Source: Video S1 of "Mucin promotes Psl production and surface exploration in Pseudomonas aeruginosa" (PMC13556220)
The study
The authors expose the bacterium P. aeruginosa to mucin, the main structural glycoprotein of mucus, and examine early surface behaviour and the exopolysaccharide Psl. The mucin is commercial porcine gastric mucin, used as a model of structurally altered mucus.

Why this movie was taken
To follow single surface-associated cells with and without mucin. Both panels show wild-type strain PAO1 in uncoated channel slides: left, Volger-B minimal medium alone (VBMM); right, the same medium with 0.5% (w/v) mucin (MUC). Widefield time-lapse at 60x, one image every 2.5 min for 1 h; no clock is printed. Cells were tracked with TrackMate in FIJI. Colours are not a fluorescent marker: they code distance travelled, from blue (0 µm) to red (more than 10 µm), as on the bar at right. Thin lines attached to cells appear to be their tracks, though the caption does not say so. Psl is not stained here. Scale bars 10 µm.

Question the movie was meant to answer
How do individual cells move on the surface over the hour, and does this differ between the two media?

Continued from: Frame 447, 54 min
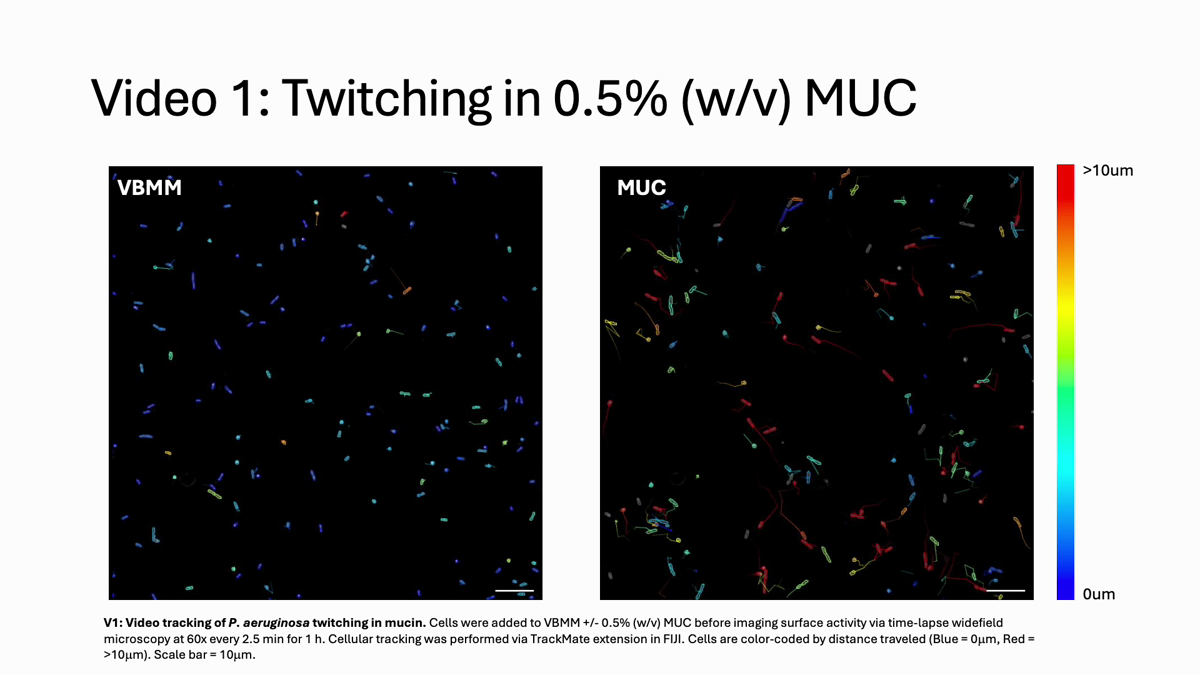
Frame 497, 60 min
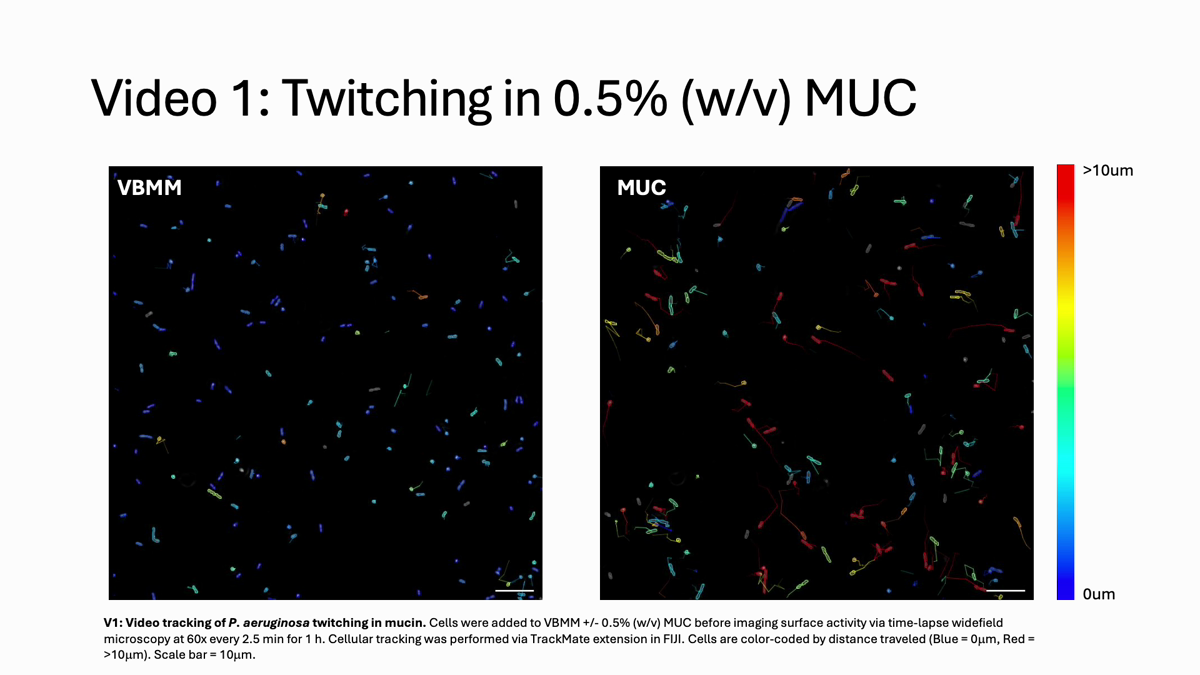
VBMM cells still move by stop-and-go twitching, and stalled cells can restart. A long-distance rod at the upper right holds almost to the end while its tail fades, then jumps about 4 µm in the final image change; a similarly coded cell near the top also stays put, then jumps about 4 µm. Their stalls are therefore reversible, which fits occasional productive pilus pulls against firm body anchoring, though neither is visible. At the lower right, a cell moves about 4 µm, slows and turns sharply, as if a different pilus took over.

Right of centre, one of two neighbouring rods jumps, then vanishes leaving its track. In the next image a compact cell stands about 5 µm from the other rod, either a new arrival or the jumper relocated; it moves in beside the rod, which then slides about 4 µm away and disappears. This is exchange rather than division. The uncoded cells in the last image say little, because a cell first seen there cannot yet have a track.

Most low-distance cells remain in place: only about 6% of displacements exceed 1 µm, which still favours less frequent and less persistent motion without mucin. The mucin panel is held.

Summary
*P. aeruginosa* moves along surfaces by extending, anchoring and retracting type IV pili, while body adhesion resists the pull. Pili, flagella and Psl are not visible here, so the mechanism is inferred. The panels play in succession, each showing 25 images (its own hour), so label times are not shared experimental time.

Mucin-exposed cells move first, until about the 30 min label. From the start rods crawl in different directions, then run, pause and restart; a typical moving cell covers 1.8 µm per 2.5 min (0.7 µm/min) and the longest hand-followed runs reach 1.1-1.4 µm/min. Some cells travel while compact, probably upright, and others vanish while new cells land. Cells meet and separate, and by the last image they are no more clustered than chance.

VBMM cells are held at first and move from about the 32 min label to the end. One travels roughly 10 µm early, but most stay in place throughout, with occasional 4-5 µm bursts and long pauses. Cells also leave and appear here, at least some probably by division, as when one long rod becomes two short cells. Counts rise in both fields (about 65 to 114 in mucin, 92 to 141 in VBMM).

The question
Mucin-exposed cells move far more often and keep going longer. About 51% of their image-to-image displacements exceed 1 µm, against 8% in VBMM, and a cell that has just moved moves again 65% of the time, against 27%. Directions are nearly random in both, which rules out drift. Attachment is also looser: about 10% of tracked mucin cells disappear per image, against about 3% in VBMM. The movie answers clearly for these two fields, but only partly in general. VBMM stillness before the 32 min label, and mucin stillness after 30 min, are display holds. Single fields, broken tracks and untracked cells limit the comparison, and 2.5 min sampling hides individual pilus pulls. Pilus activity, adhesion and Psl cannot be separated. Nor can flagella be excluded: mucin-induced surfing of whole colonies needs flagella but not pili (PMC7122816), and mucin-triggered biofilm dispersal also needs them (PMC6180003).

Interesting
1. When cells do move, typical steps are almost equal in the two media (medians 1.8 µm in mucin and 1.6 µm in VBMM per 2.5 min). Mucin may therefore release cells to move more often and for longer rather than strengthen pulls. Moderate confidence, because a fixed mixture of mobile and stuck cells could mimic persistence. Test by imaging labelled pili every second, with *pilA*, *pilT* and *psl* mutants, and comparing run and pause durations.

2. Compact, probably upright cells travel, but much less often than flat ones (18% against 60% of steps in mucin), although walkers are elsewhere described as faster than crawlers (PMC8291582). Tipping up may serve release instead: cells that have just turned compact are lost somewhat more often than cells that stay flat, 16% against 9% in mucin and 7% against 2% in VBMM. Low confidence, since posture is inferred, tracking can fail, and only the VBMM difference, resting on five losses, exceeds chance. Test with three-dimensional imaging of *pilA* and *fliC* mutants, scoring posture before departure.

3. Rods lengthen in mucin (median about 2.7 to 3.2 µm over the hour) but shorten slightly in VBMM (about 2.7 to 2.5 µm). Mucin might alter growth, division or which cells stay attached. Low confidence, because focus and segmentation differ, touching cells can merge and cells exchange. Test by measuring cell length and lineages with a membrane dye at closer intervals, alongside growth curves.

